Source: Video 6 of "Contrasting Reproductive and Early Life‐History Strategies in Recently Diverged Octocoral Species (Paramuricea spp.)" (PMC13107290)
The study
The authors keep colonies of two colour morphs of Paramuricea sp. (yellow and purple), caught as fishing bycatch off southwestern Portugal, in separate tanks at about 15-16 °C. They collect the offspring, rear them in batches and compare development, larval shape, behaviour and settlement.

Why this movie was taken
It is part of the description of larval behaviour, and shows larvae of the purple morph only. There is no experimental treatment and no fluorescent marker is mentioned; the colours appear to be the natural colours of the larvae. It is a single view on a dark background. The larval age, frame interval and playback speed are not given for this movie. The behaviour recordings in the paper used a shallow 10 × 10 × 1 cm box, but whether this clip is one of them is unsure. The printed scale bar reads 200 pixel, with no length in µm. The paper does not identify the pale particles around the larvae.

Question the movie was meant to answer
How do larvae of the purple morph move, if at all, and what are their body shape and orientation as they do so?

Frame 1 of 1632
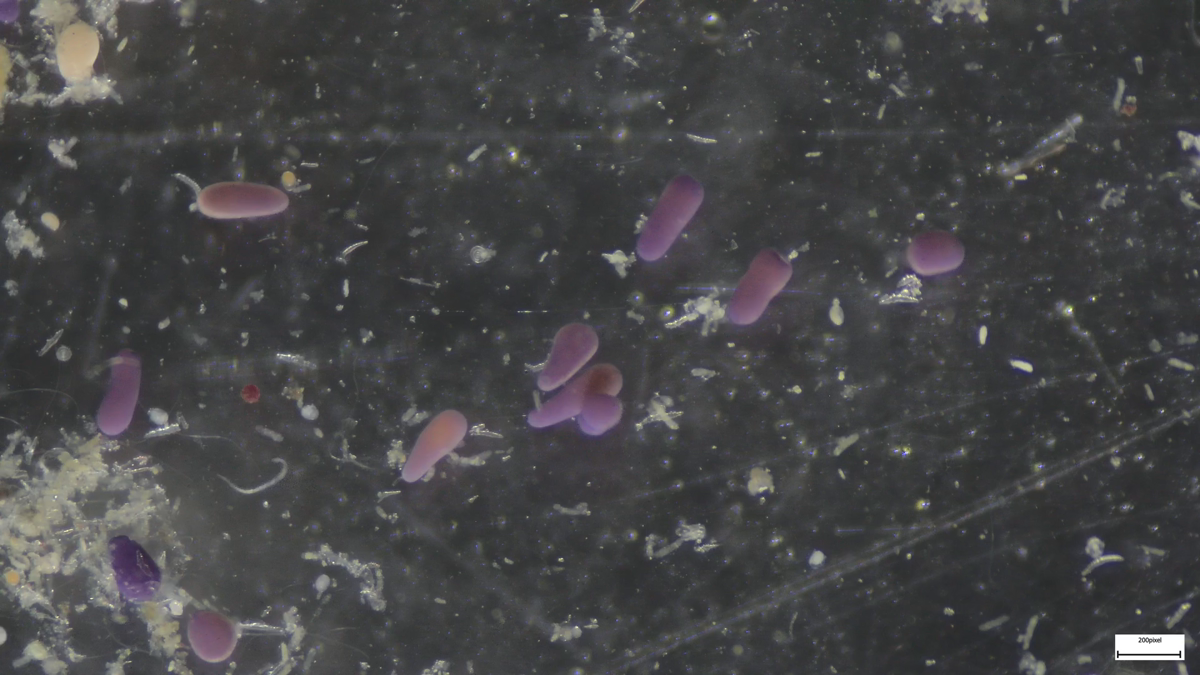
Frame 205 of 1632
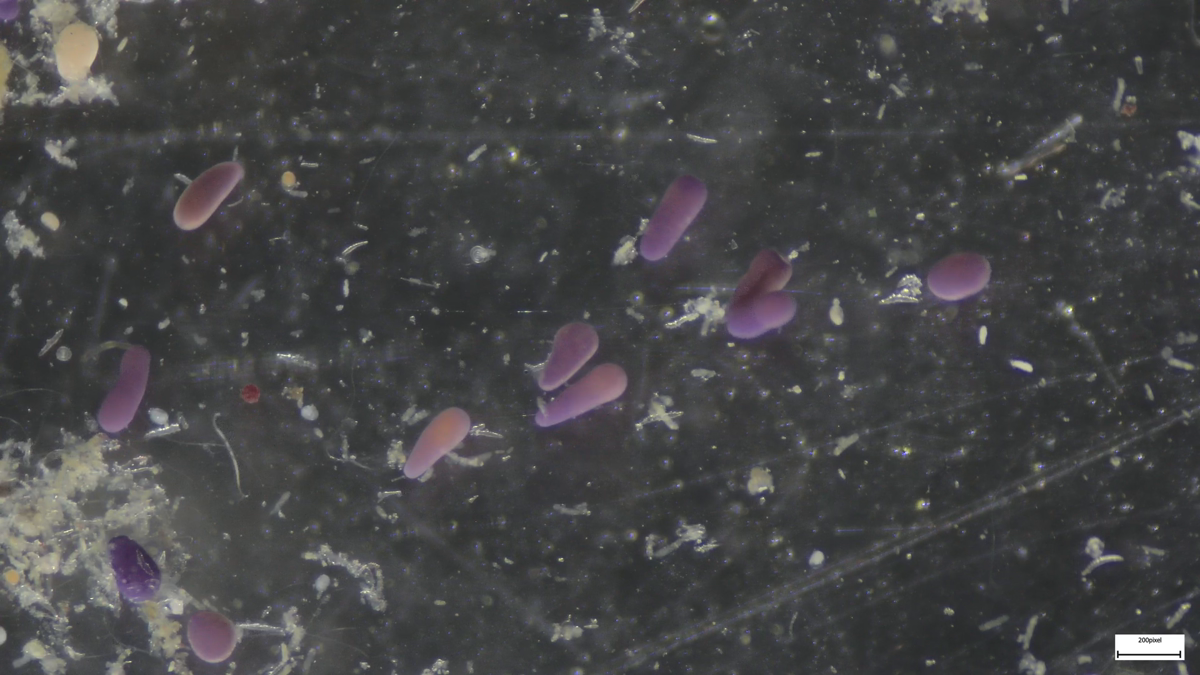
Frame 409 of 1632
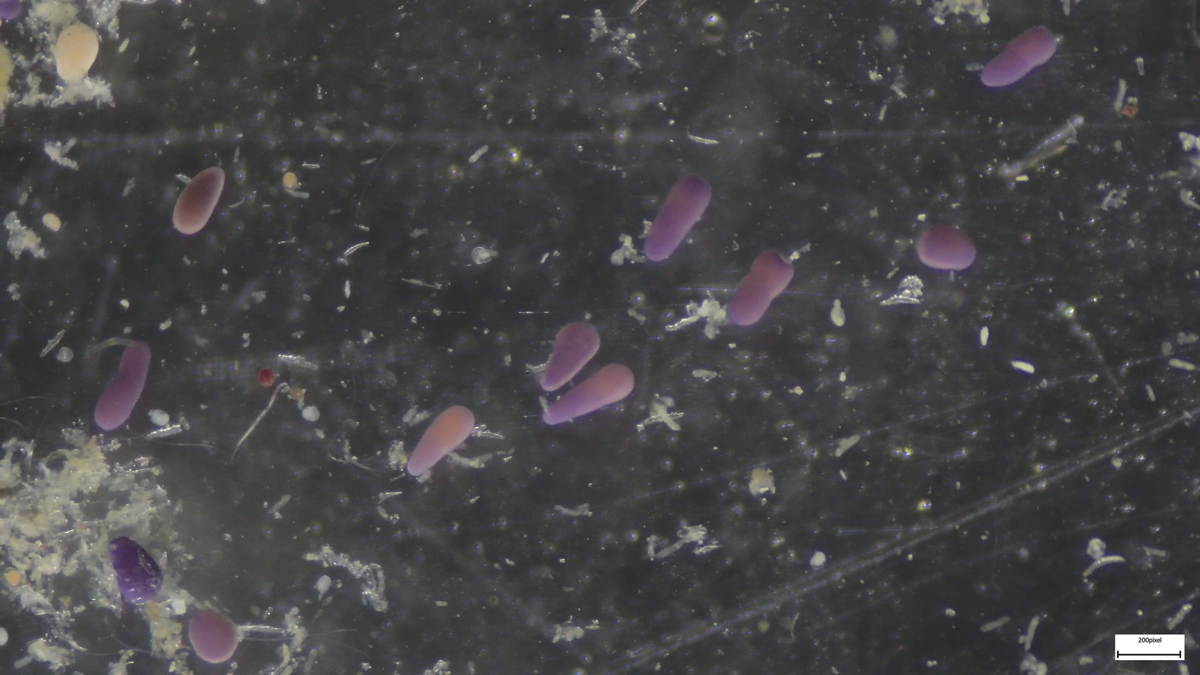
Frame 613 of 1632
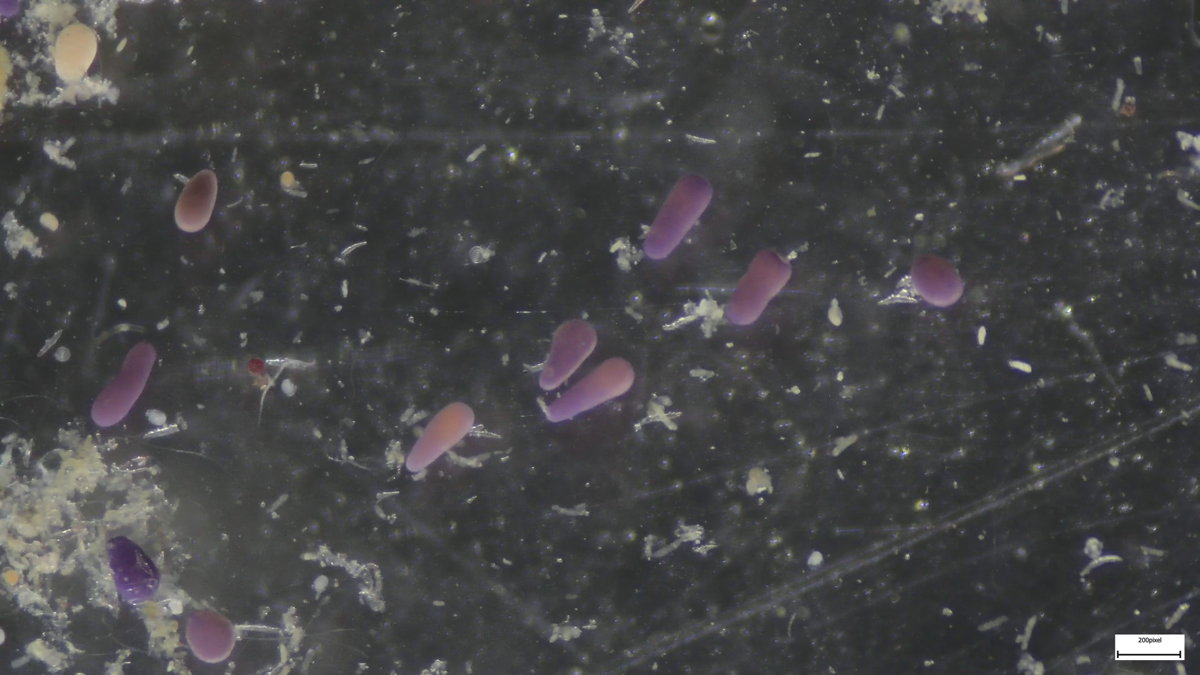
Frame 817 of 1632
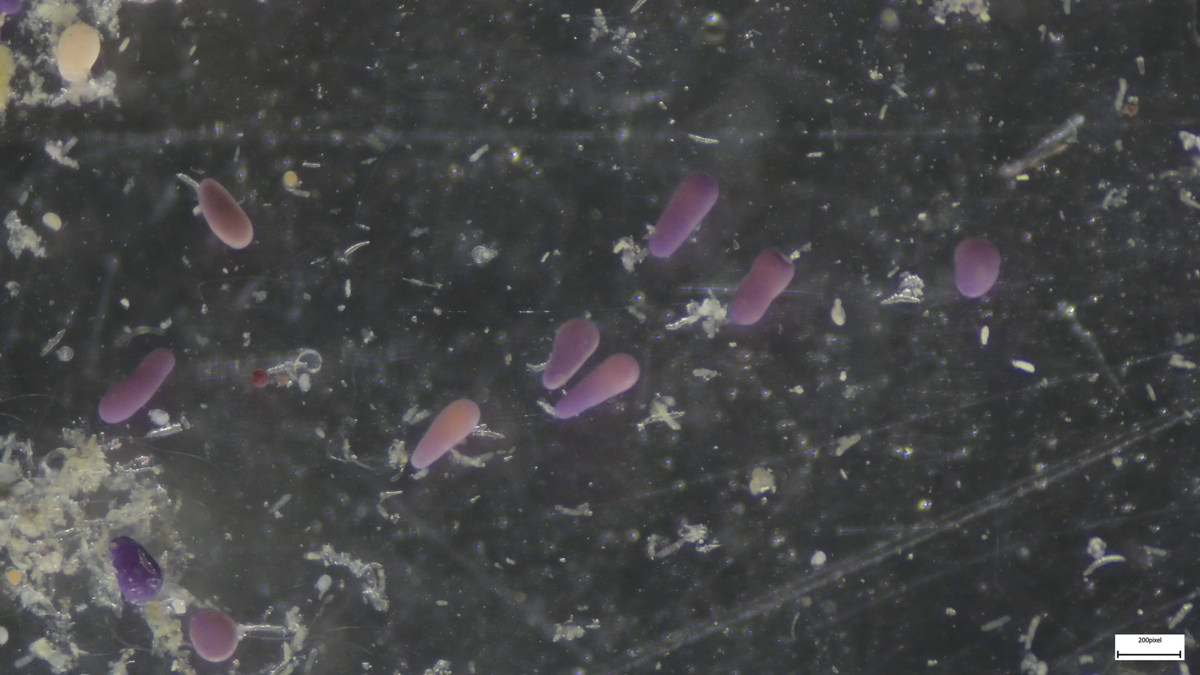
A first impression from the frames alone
Larvae scored as resting creep very slowly, broad end first. Comparing the first and late close-ups, the lower central club advances by roughly a fifth of its length and the orange-pink club by about a tenth, both toward the broad end, while background particles hold their places. The upper central rod also shifts slightly. Each interval is too small to notice, so the notes call them still. There may be a slow bottom-gliding mode with the cilia against the floor, distinct from swimming, and the share of active larvae may be underestimated. All creep in a similar direction, so a weak current or slow dish drift must be excluded.

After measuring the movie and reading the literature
Resting-looking coral larvae slowly crawl, broad end first
Three of five purple sea-fan larvae that look motionless on the dish floor creep forward, broad end leading, by about one eighth to one fifth of a body length in roughly 900 video frames, most likely a slow version of the floor-crawling the authors already describe.

The killed-larva control, a side view and a frame rate are missing, so the cause cannot be proved from these files.

The observation itself holds. After subtracting a camera shift of no more than about 3 px, three of five still-looking larvae in the first field have clearly moved by frame 904: the orange-pink club by 16 px along its axis, the lower central club by 18 and the upper central rod by 11, or 0.21, 0.20 and 0.13 of a body length. Both ends advance and the wider end leads. A fourth, the upper club, moves about 5 px; the mid rod does not move. The orange club moves about twice as far as first reported.

Some measurements weaken the picture. The rod moves obliquely (7.6 px sideways), and its early slopes are no steeper than the noise of single blocks in control bodies, although its total is far above theirs. The lower club hardly moves before about frame 300. All four movers share an upper-right heading, as a weak current would produce.

Against a current, loose debris moves only with the camera. In the second field, where static debris holds within about 1 px over frames 1435-1630, a club travels left with its broad end leading and a rod travels upward, while at least four other bodies stay within about 3 px. I put self-propelled crawling at about 80% and a current at about 12%. Cilia, floor contact and the aboral identity of the broad end are inferred.

Both other purple-morph movies, one larva each, show broad-end-leading travel against a registered background: Video 5 at about 0.45 px per frame, though obliquely in its first 229 frames, and Video 4 by about 150 px over 960 frames. Per body length and frame these are roughly seven times faster than the creepers, but frame rates are unknown.

The paper already states that purple larvae slowly crawl over the floor, in text, captions and Figure 13. Figure 10 scores upward and rotating larvae, not resting ones, so the suggested undercount of active larvae does not apply to it. Figures 8, 9 and 11 give no crawling data. P. clavata is known to crawl too, and to sit on the bottom 95% of the time.

So the creep is real, but a separate gliding mode is not supported. What is left as new is small: a measured, very slow crawl in three larvae that look at rest.

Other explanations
1. Weak bottom current or tilt, about 12%. For: 4 of 4 movers in the first field share a heading and most larvae there are similarly aligned. Against: loose debris moves only with the camera; the mid rod, similarly aligned, stays put (it abuts debris, so may be held); in the second field movers go left and up while at least four other bodies move no more than about 3 px. Needs killed larvae.
2. Camera, stage or dish drift, about 1%: measured and subtracted.
3. Shape change, about 2%: both ends advance; lengths nearly constant in rod (86 to 88 px) and orange club (75 to 77), 96 to 88 in the lower club. In the second field a long club at the top does swing only its free end (-7.1,-6.5 v -0.8,-2.5), so single-end tracking would mislead.
4. Mucus threads or nudges by swimmers, about 5%: a swimmer overlaps the lower club at frame 1 and clumps lie at tails; debris at the rod tail shifts erratically.
5. A gait distinct from crawling: no evidence for it; slower speed alone does not separate it.

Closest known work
Nearest: PMC13107290 (source, opened): slow floor crawling of the same morph, in words and Videos 4-5. Left as new: only the numbers, i.e. that 3 of 5 still-looking larvae in Video 6 creep, and how slowly.
PMC7581755 (opened): sister species P. clavata spent 95% of time on the container bottom, with crawling or free fall in the other 5%, and did not swim. Same behaviour; the passages read do not say whether slow creep was counted.
PMC8340903 (opened): Dentomuricea planulae mostly on the bottom with slight rotational and unidirectional movements; its table lists crawling for P. clavata; speed tracks under 2 mm excluded.
PMC12225738 (not opened; abstract): treats aboral as anterior in cnidarian planulae, which would fit broad-end-first.

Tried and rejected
Camera drift (registration). Pure shape change (both ends move). One shared current for the whole dish (other headings in the second field; not excluded within the first). Segmentation of the touching upper club and mid rod failed and was replaced by template matching. My earlier statement that the upper club did not appreciably creep was narrowed after sub-pixel tracking. Frames 1021-1192 and 1024-1174 were not used because of stage motion or scattered registration. Speed in µm/s was not computed.

